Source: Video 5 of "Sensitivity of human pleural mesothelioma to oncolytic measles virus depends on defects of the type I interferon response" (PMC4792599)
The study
The authors expose a panel of human malignant pleural mesothelioma cell lines, established from patients' pleural effusions, and some healthy primary human cells to the attenuated Schwarz vaccine strain of measles virus. They compare how the cells respond and look for what determines the differences.

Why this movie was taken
It is one of a series filming individual cell cultures after exposure to virus encoding eGFP, at a multiplicity of infection of 1. Single panel: cells in transmitted light (grey) with eGFP overlaid in green; eGFP is encoded by the virus, so green marks cells expressing viral genes. 10x objective, no scale bar. One frame every 30 min; the printed clock runs from 00:00 to 004:16:30 (read as days:hours:minutes, about 112.5 h). The exact delay between adding virus and the first frame is not given.

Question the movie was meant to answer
Does the virus express its genes and spread in this culture, and what happens over time to the shape, contacts and survival of green and non-green cells?

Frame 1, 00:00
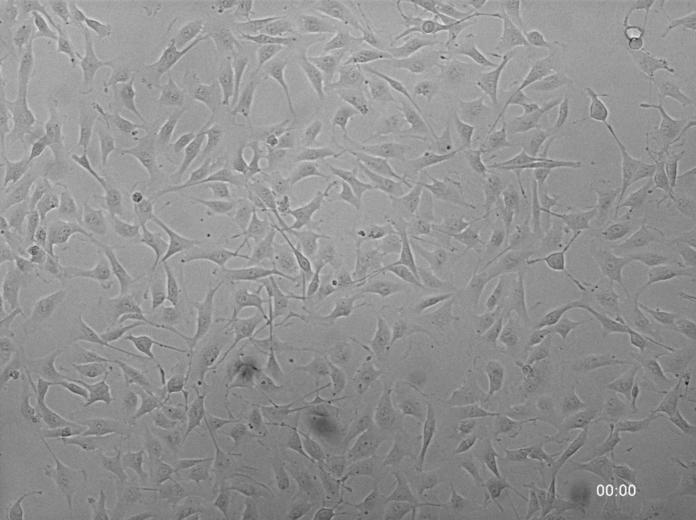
These are human pleural mesothelioma cells, probably the Meso35 line, growing as a loose adherent sheet. They are spindle-shaped or stellate, and many touch neighbours through long, thin processes while bare substrate remains between them. That form suggests spread, probably motile cells with mesenchymal character rather than a tight epithelium.

The other partner is vaccine-strain measles virus. From other work, its H protein binds receptors, chiefly CD46 on non-lymphoid tumour cells, and its F protein fuses the viral envelope with the plasma membrane. The RNA genome is then transcribed in the cytoplasm, so eGFP reports viral gene expression rather than mere attachment. H and F that reach an infected cell's surface can fuse it with receptor-bearing neighbours into a multinucleated syncytium. A working type I interferon response can restrict this spread, and many tumour cells have lost part of it. The film tests how far the virus gets here, and at what cost to the cells.

At the start no cell shows detectable eGFP. Virus may already have bound or entered, but its products have not accumulated visibly. Most cells are flat and well attached, with single nuclei where these can be resolved, and I see no clear syncytium. The few compact, rounded cells could be dividing or dying, a baseline for judging later damage.

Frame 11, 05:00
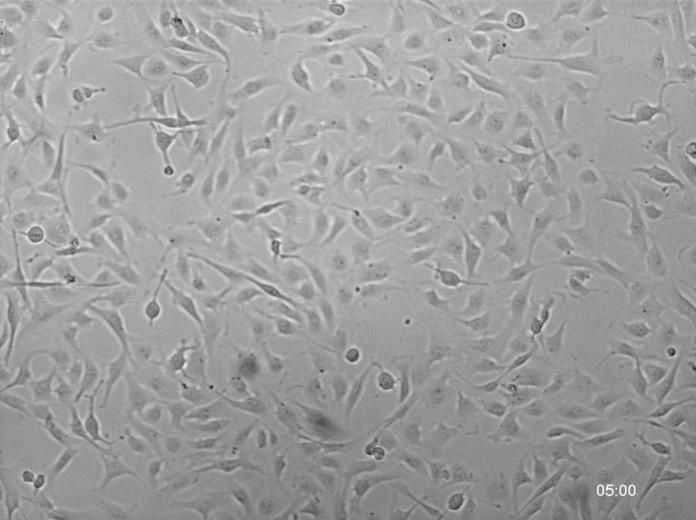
The cells are still dividing and moving while viral products remain below detection. Within the sheet, two cells round up at about 01:29; each is replaced by a touching pair of small round cells by 02:00, and by 03:00 to 03:29 mostly flattened cells occupy that patch. One was still spread at 00:59, so it spent no more than an hour round. The order and pace fit mitotic rounding, cytokinesis and respreading. Similar round cells and pairs come and go across the field, so rounding alone should not be read as viral damage; a few irregular, blebbed cells may be dying.

The spindle-shaped cells change neighbours and redraw the gaps between them within hours, supporting the earlier inference of motility. Such contacts could later give the virus routes to new cells.

No cell shows eGFP and I see no clear syncytium. In other cells, measles reporters commonly take most of a day to become visible, so five hours of darkness cannot distinguish slow early transcription from failed entry or restriction.

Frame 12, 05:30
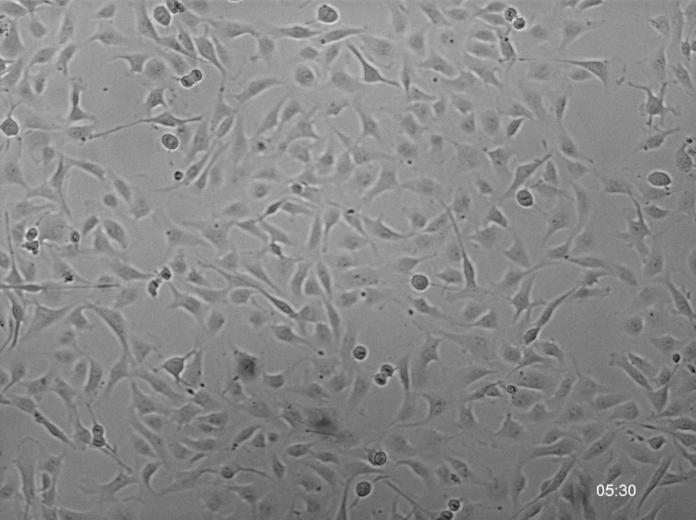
The cells are still going through mitosis, and this half hour shows it more directly than before. Just below the central gap, a single round cell has been replaced by two small, touching round cells, each with a dark bar that is probably its separated chromosome set. A large round cell near the top edge has likewise become a pair, so cytokinesis fits within one frame interval. Near the middle of the sheet, a spindle-shaped cell has apparently pulled in its body and become a sphere, with a thin strand still beside it. This fits mitotic rounding, in which cortical actomyosin tension and loosened adhesions round the cell while retraction fibres may anchor it. Another newly round cell has a dark central band, probably a metaphase plate.

These features favour division over viral damage for these cells. No cell shows eGFP and I see no clear syncytium, so any early infection has not visibly stopped these cells from cycling.

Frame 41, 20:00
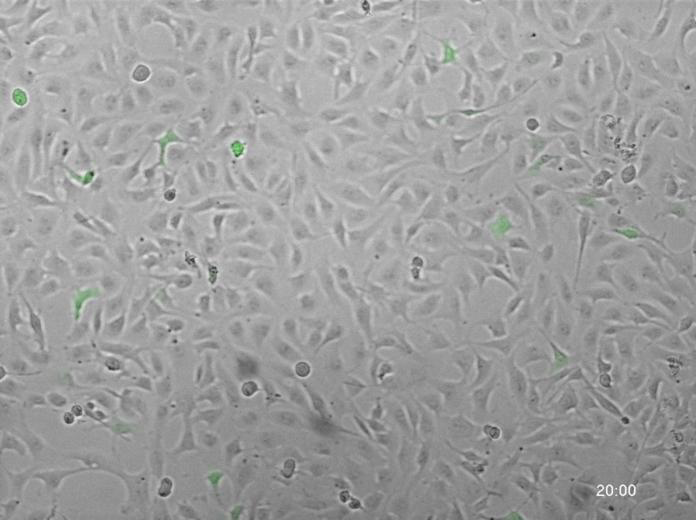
Measles virus has now entered some of these cells and is expressing its genes. eGFP is first faintly detectable near clock 15:00, is visible in several cells by 17:30, and marks well over a dozen by 20:00, with some much brighter. This rise probably reflects viral polymerase making more mRNA and new genome templates, while stable eGFP accumulates. It resolves the early darkness as delay, at least in these cells.

The positive cells are scattered among negative neighbours, which fits separate primary infections better than spread from a focus. They are few for a nominal MOI of 1, perhaps because of inefficient entry, early restriction or slower expression in others. Most remain flat and single, with no clear syncytium. Two bright cells are rounded, one with a knobbly outline, so mitosis or early death is possible.

Meanwhile the sheet has filled most gaps, consistent with continued division and spreading. Many cells now look more polygonal, so their earlier spindle shape partly reflected low density. A few strings and clumps of dark granules lie among them from about 07:30, before any eGFP is visible; they are probably dead cells, a background loss that cannot simply be assigned to viral expression.

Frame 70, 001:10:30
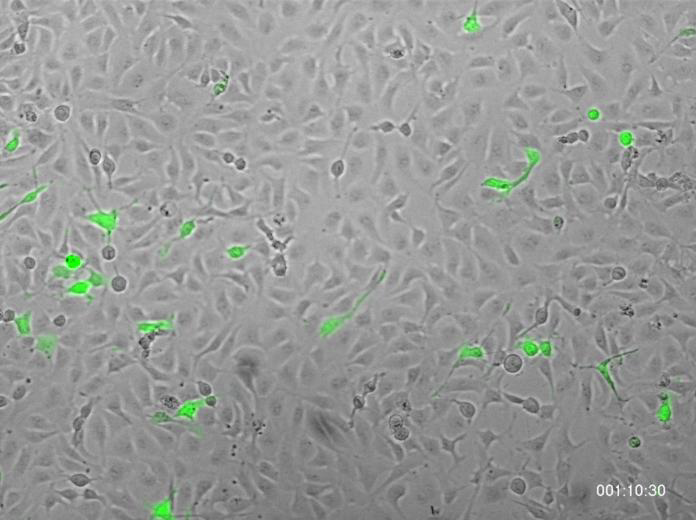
The infection is deepening within cells more than it is spreading through the sheet. eGFP is now strong in most positive cells, which fits continued viral transcription plus accumulation of stable reporter. The positive cells have roughly doubled, to about 35, through some mix of late primary infections, local transfer and division of infected cells.

Division has direct support. In the cluster near the left edge, a dimly eGFP-positive cell that was still flat at 001:02:30 is round by 001:03:00 and shows a dark central band, a metaphase plate, by 001:03:30. The band is seen until about 001:06:00; the cell is constricted and blebbed at 001:07:00, is two touching spheres at 001:07:30, and gives two separate, flatter, dim daughters by 001:09:30. An infected cell can therefore complete mitosis and pass viral products to both daughters. It took about four hours, against an hour or less for the eGFP-negative division timed earlier, so infection may slow mitosis, though this is one cell.

Outcomes differ: many positive cells stay spread and motile, while a few small, intensely bright ones remain rounded, probably dying. The negative sheet remains nearly confluent, and I see no clear large syncytium, so fusion is so far limited or absent.

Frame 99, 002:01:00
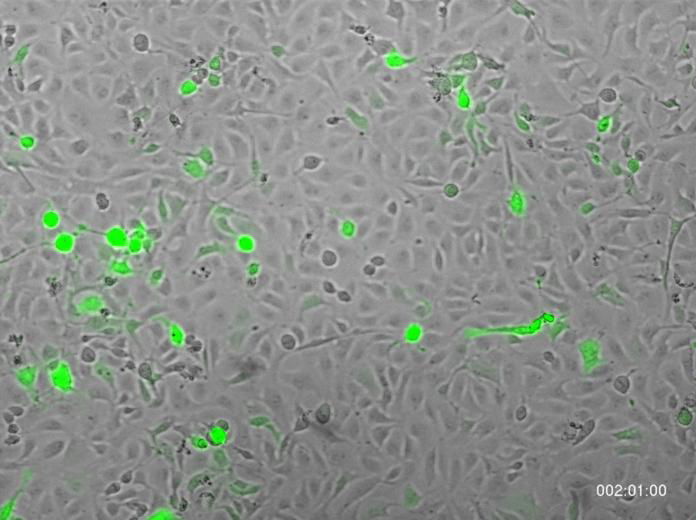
Measles virus is now spreading locally, probably through a second round of infection. Since about 001:20:00, many dim eGFP-positive cells have appeared, clustering beside older bright cells in the left and upper-right patches, and positives have roughly doubled to 50 or more. Dim signal next to bright suggests recent infection by neighbours, through contact or short-range virus release. Daughters of infected cells or late primary infections could contribute, but fit this clustering less well.

The early-infected cells are changing shape. In the left cluster, several that were spread or elongated at 001:13:00 had become bright spheres by 001:18:00 and stayed round to 002:01:00, one keeping a thin process. That outlasts the divisions seen earlier, favouring virus-induced cytoskeletal collapse and detachment, though mitotic arrest is possible. Their retained eGFP suggests their membranes have not yet ruptured.

The long bright body right of centre could be fused or merely overlapping cells; I see no clear large syncytium. The negative sheet remains nearly confluent, so damage is still concentrated in infected patches.

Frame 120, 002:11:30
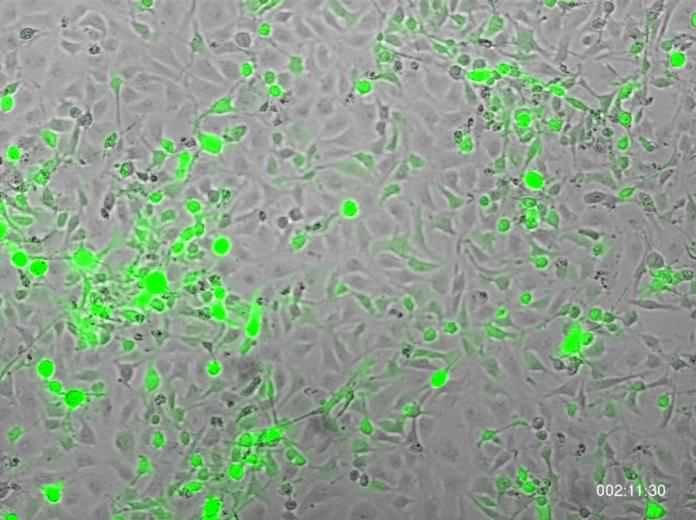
Measles virus is now spreading rapidly, probably from second-round infected cells as well as the original bright ones. eGFP-positive cells have risen from 50 or so to well over 150, with the steepest visible gain around 002:06:00. Existing patches widen and fill with dim cells, supporting local transmission, while dim cells between patches suggest free virus or migrating infected cells also contribute.

Infected patches are losing sheet architecture: many positive cells are small, rounded or drawn into thin processes amid granular debris, whereas negative cells in the centre remain flat. Virus-driven loss of adhesion and death is likely, though I cannot assign every fragment to an infected cell.

In the left cluster, the largest bright sphere about doubles its projected area between 002:03:30 and 002:06:00 while neighbouring bright cells disappear beside it, ending over three times the area of a typical rounded cell. This favours limited fusion, although overlap remains possible. Next to it, a broad, diffuse eGFP-positive body, several times the area of a typical flat infected cell, appears by 002:04:00 and draws in to a bright, process-bearing body by about 002:10:30; a spread syncytium or a rounded cell flattening again could explain it. Another sphere regains a process-bearing shape by 002:06:00, so my earlier inference of collapse was too general: rounding may sometimes be reversible.

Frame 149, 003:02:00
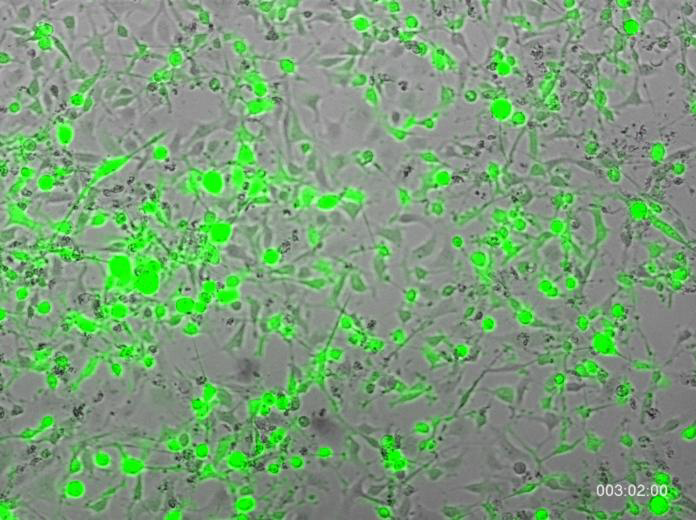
Measles virus has moved from expanding patches to infection across nearly the whole culture, and the sheet is now breaking up. eGFP-positive cells invade the formerly negative centre, many still dim and spread, which fits recent infection from several sides. A minority of flat cells remain without detectable eGFP; they could be uninfected, resistant or early in infection.

Cell loss now outpaces any replacement: by 002:23:30 the sheet is visibly thinning, and by 003:02:00 bare substrate separates shrunken, rounded cells from others stretched into long processes. Clumps of dark, granular remains with little eGFP are more numerous, probably cells whose membranes ruptured and leaked the reporter, although dying negative cells could contribute.

In the left cluster, two bright bodies much larger than single rounded cells persist throughout, then draw together until they touch. Their size and persistence strengthen the case for small, contracted syncytia, but saturated eGFP hides their nuclei and could exaggerate size. Most positive cells still look single, so fusion seems not to be the main route of spread.

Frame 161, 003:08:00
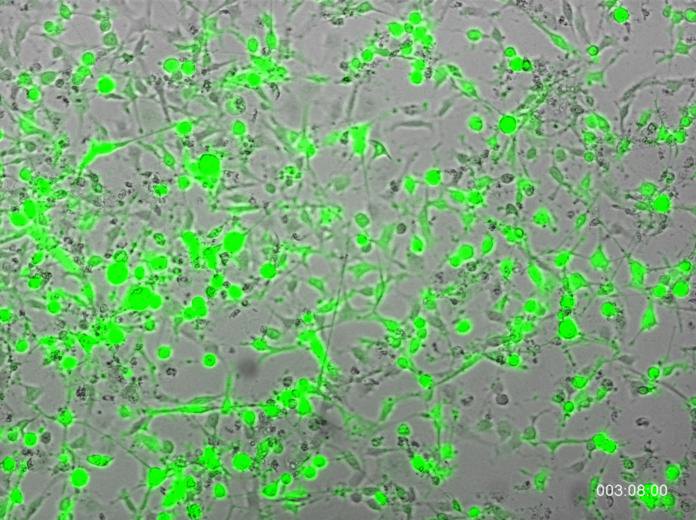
Measles virus is now maturing in the recently infected cells while the sheet keeps disintegrating, so most of the remaining culture is probably moving through the same course, only out of step. In the centre and right of the sheet, many cells that were dim now show stronger eGFP, and several are still spread and tapered. High viral expression therefore does not immediately abolish adhesion. Few flat cells without detectable eGFP remain.

Attached cells are thinning into long processes across widening bare substrate, and below the left cluster eGFP-positive cells stretch into a long strand. This probably combines loss of neighbours with contraction around the remaining adhesions. Dark granular clumps keep accumulating, so death continues, though no burst of loss stands out.

The two large bodies in the left cluster separate slightly by 003:05:00 and remain distinct, the lower one becoming angular. Six hours of proximity without merging shows that contact alone does not ensure fusion; each could still be a small syncytium.

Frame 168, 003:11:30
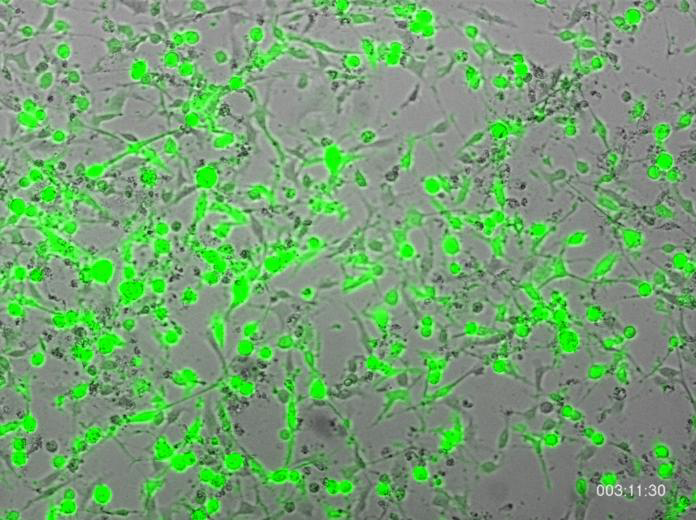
The infected cells are still mechanically active while the culture fails: they pull, stretch and migrate, though their monolayer is gone. Below the left cluster, the eGFP-positive strand resolves into separate spindle-shaped cells. One draws away over about two hours, its long process becoming straight and taut, which implies working actomyosin and at least a few firm attachments. A neighbouring cell with a similar process instead rounds and turns knobbly, so cells with similar shapes and strong viral expression still follow different courses.

The two large bodies remain distinct. The lower one becomes rounder and grainy, probably from blebbing or vacuolation, although debris lying on it could look similar. Above them, another large bright body shrinks as an elongated cell or lobe appears beneath it. Some apparent syncytia may therefore be overlapping cells.

Granular remains stay abundant and few flat cells lack eGFP, so death continues gradually rather than as one synchronous collapse.

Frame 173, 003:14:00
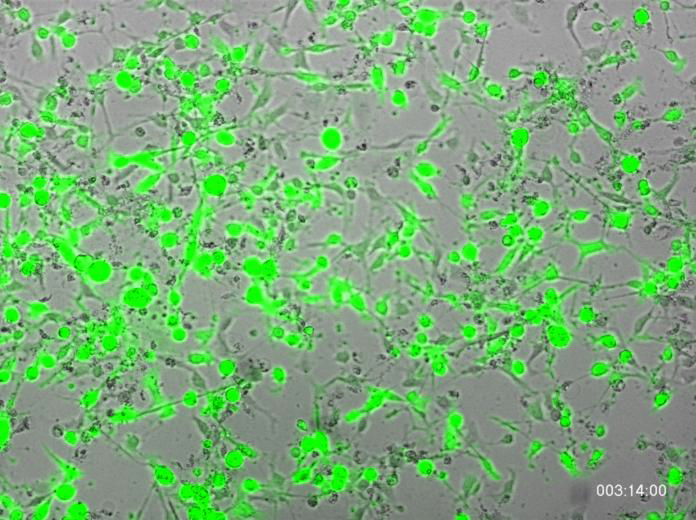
Infected cells are still collapsing individually, and the change can be abrupt. The bright, process-bearing cell above the centre draws in its arms and is nearly spherical by about 003:13:00, staying round to 003:14:00. Below the left cluster, a long vertical cell remains stretched until 003:13:00, then loses that form within an hour, leaving compact bright cells nearby. Such speed suggests adhesions failing under maintained cortical tension. Both keep strong eGFP, so rounding apparently precedes membrane rupture.

Others hold on: a cell below the left cluster keeps its straight, taut process throughout, and a stellate cell to the right stays spread while shifting position.

The two large bodies remain distinct. The lower one broadens and looks lobed and grainy; a dimmer, sharp-edged sphere appears against the upper one around 003:12:00 and persists, perhaps a large bleb or a swollen neighbour. Neither settles whether these are syncytia. Bare substrate widens near the centre through retraction, migration and probably detachment, without a synchronous die-off.

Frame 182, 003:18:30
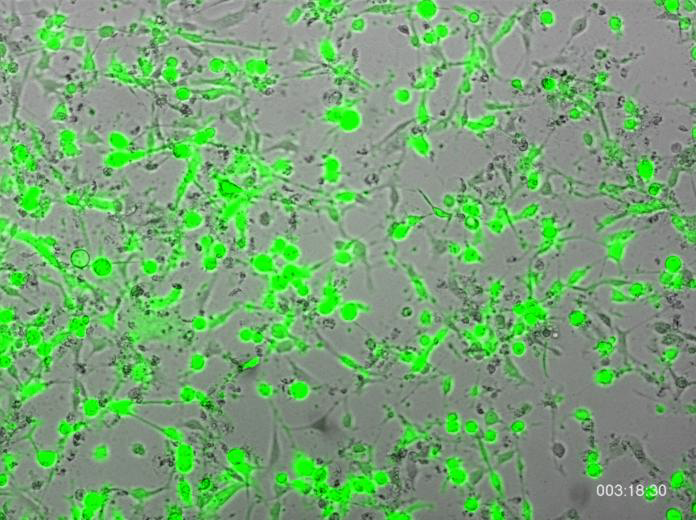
Infected cells now appear to be crossing from rounding into final loss, most clearly in the lower of the two large bodies of the left cluster. It smooths into a rounder body, persists to 003:18:00 and half an hour later is replaced by a small dark granular remnant with little eGFP, beside a curved, elongated cell that was already there. Such sudden loss of reporter with a remnant left in place fits membrane rupture. The upper body shrinks to a much smaller sphere by 003:18:00 but survives with fine processes around it, so it has lost volume, split or been uncovered from an overlapping cell. Neither body ever proved to be a syncytium.

The dim sphere beside the upper body ends as a sharply outlined, nearly empty ring, probably a swollen cell or bleb leaking eGFP as its membrane fails. A diffuse eGFP patch below, already faint by 003:14:00 and broader and brighter by 003:18:00, did not gain signal when the lower body vanished. It is therefore not simply that body's spilled contents; a very thin, widely spread cell or syncytium is more likely.

Nearby, bright cells gather into a clump of separate spheres without clearly fusing. Others still hold taut processes, and a few spread cells show no detectable eGFP.

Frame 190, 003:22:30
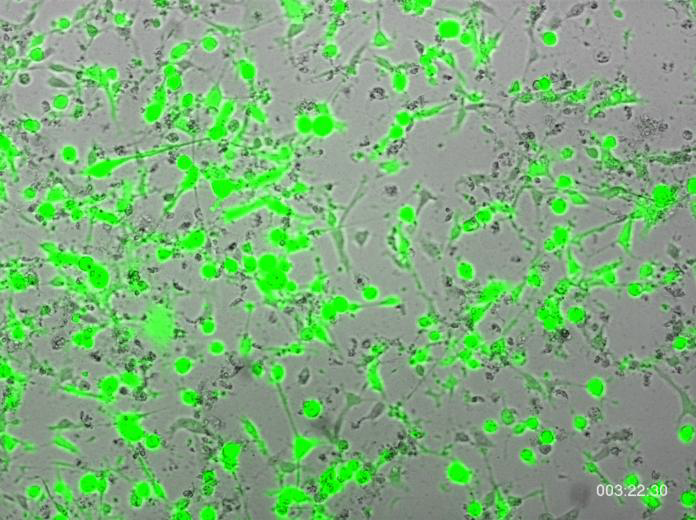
The infected cells are still contracting one by one, although some keep firm anchors. Below the left cluster, an eGFP-positive cell holds two taut processes until about 003:21:00, then draws them in and is a compact, thickened body by 003:22:30. To its right, another bright cell lengthens into a spindle by 003:19:00 and becomes triangular by 003:20:30, keeping a long straight process to the end. Strong viral expression therefore still permits polarity and traction in some cells.

The diffuse eGFP patch pulls in its edges between 003:19:00 and 003:20:30, leaving scalloped, concave margins, and then persists as a smaller, brighter body. Spilled protein would disperse rather than retract from an edge, so this is a thin adherent cell. While spread it covered several times the area of a typical flat infected cell, which makes a syncytium probable, although its nuclei cannot be counted. The nearly empty ring remains beside its bright neighbour for hours, as a leaky ghost or bleb that has not collapsed might.

The clump of spheres tightens into a lobed mass; saturated eGFP leaves fusion unresolved. Granular remains persist, with no synchronous die-off.

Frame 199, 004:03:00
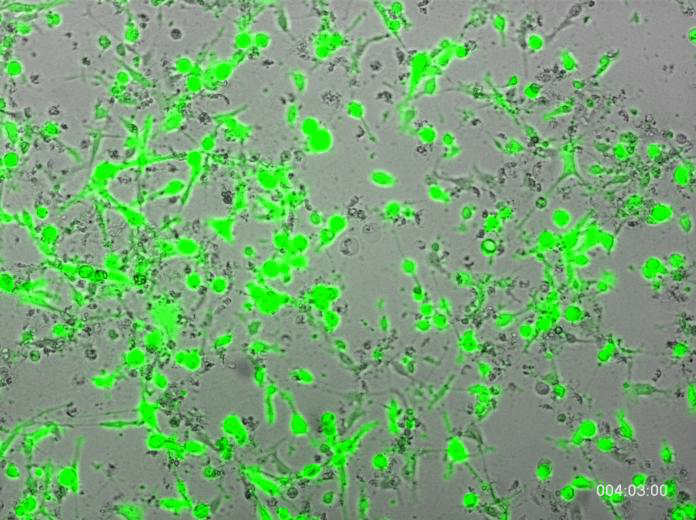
Many infected cells are still remodelling rather than going straight to death, and some recover from contraction. Below the left cluster, the cell that had drawn in its processes has long straight arms again by 003:23:30, keeps changing shape, and is stellate by 004:03:00, so my reading of that contraction as a step toward loss was too simple. The triangular cell to its right instead slides along its taut process, which shortens, consistent with traction on a remaining anchor.

The lobed mass loosens by 004:00:00 into distinguishable spheres that regroup, favouring adherent aggregation over complete fusion. The paired spheres near the centre also stay distinct. On the right, process-bearing cells gather into one broad, irregular bright body by 004:03:00; fusion is possible, but saturated eGFP hides any boundaries.

Several dim or eGFP-negative spread cells near the centre are gone by 004:00:00, through retraction, migration or detachment, so lack of strong eGFP does not guarantee persistence. The large diffuse cell below the left cluster stays attached and changes little.

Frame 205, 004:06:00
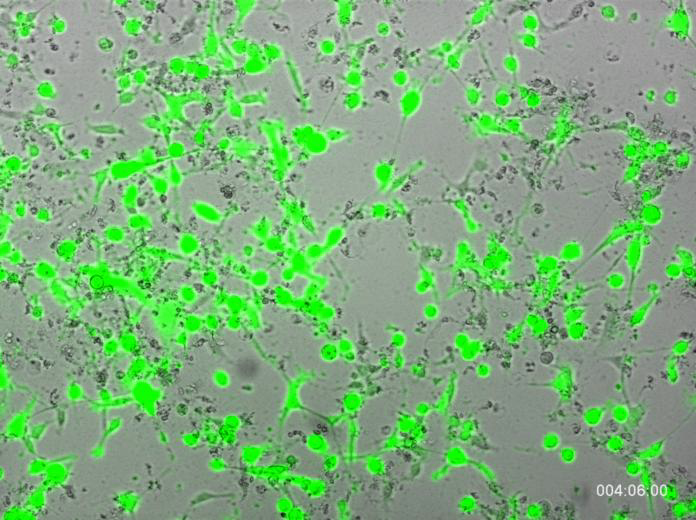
The infected cells remain contractile and motile, and their contacts keep proving reversible. On the right, the broad eGFP-positive body breaks up within about an hour and a half, leaving separate spheres and tapered cells, so it was more likely a temporary crowd than a syncytium.

Below the left cluster, the cell that had become stellate elongates, then contracts into a compact body by 004:05:30, so its recovery was brief. Meanwhile a pear-shaped cell to its right becomes stretched between opposing processes by 004:05:00 and holds that form, which implies adhesions bearing traction. Bright cells briefly line up along its upper process, then move off, leaving a thin strand.

The loosened mass rearranges again, and a star-shaped body appears among its spheres by 004:05:00; respreading or local fusion could explain it. The diffuse patch persists beside a brighter, elongated body, still consistent with a spread cell or syncytium. Granular remains stay abundant without a clear burst of death.

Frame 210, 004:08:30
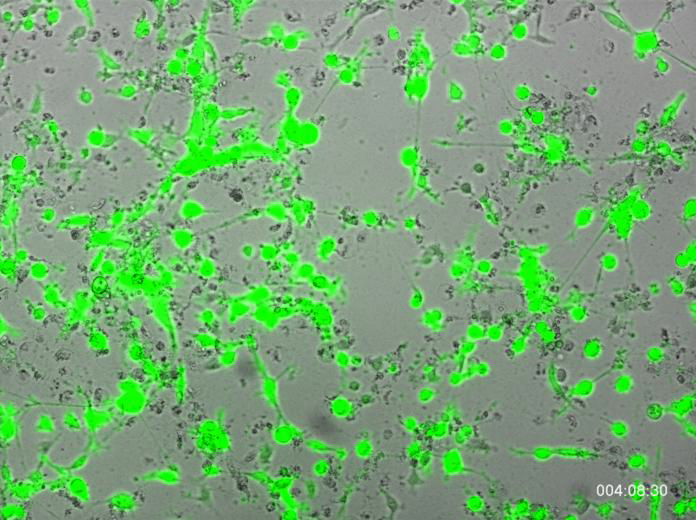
The infected cells are still drawing together and pulling on one another, gathering into larger masses without a clear burst of death. In the upper left, spheres and tapered cells join into a broad, branched eGFP-positive body from about 004:07:30, and to the right others line up into a compact column by 004:08:00. Late fusion through viral H and F is possible, but similar crowds have come apart before and saturated eGFP hides any boundaries, so aggregation by contraction is equally plausible.

The large diffuse cell below the left cluster draws out into a long, tapered tail between 004:07:30 and 004:08:00. Such directed reshaping shows that this very large, infected cell, probably a syncytium, still has a working cytoskeleton and attachments.

The large bright body below it rounds by 004:06:30, then turns angular again by 004:08:00, another reversible contraction. The cell stretched between opposing processes stays anchored but narrows, while two bright cells above the centre remain joined by a straight strand, probably under tension.

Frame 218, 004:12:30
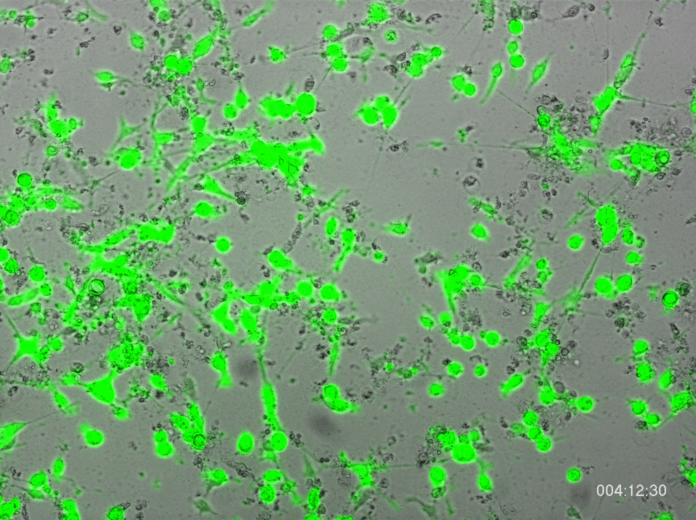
The infected cells are still pulling, letting go and re-spreading, and the newest masses again prove mostly temporary. The column on the right loosens by 004:10:00 into separate eGFP-positive cells, favouring aggregation over fusion there. The upper-left mass loses much of its vertical arm by 004:10:00, but its core stays joined and re-forms with several tapered arms, so a syncytium remains possible.

Below the left cluster, the large body smooths into an oval by 004:12:00, then becomes angular with drawn-out arms within half an hour. Such rapid reshaping suggests working actomyosin and renewed adhesion. The large diffuse cell's tail shortens and is no longer distinct by the end, probably through retraction. Above the centre, the lower of the two bright cells joined by the straight strand moves up to the other between 004:09:00 and 004:10:00, and they stay pressed together as distinct spheres. The strand thus disappears by shortening rather than breaking, consistent with one cell pulling the other in, which shows how contraction alone can build these clusters.

Several sharp-edged, ring-like bodies suggest swelling or membrane failure in individual cells, without a synchronous die-off.

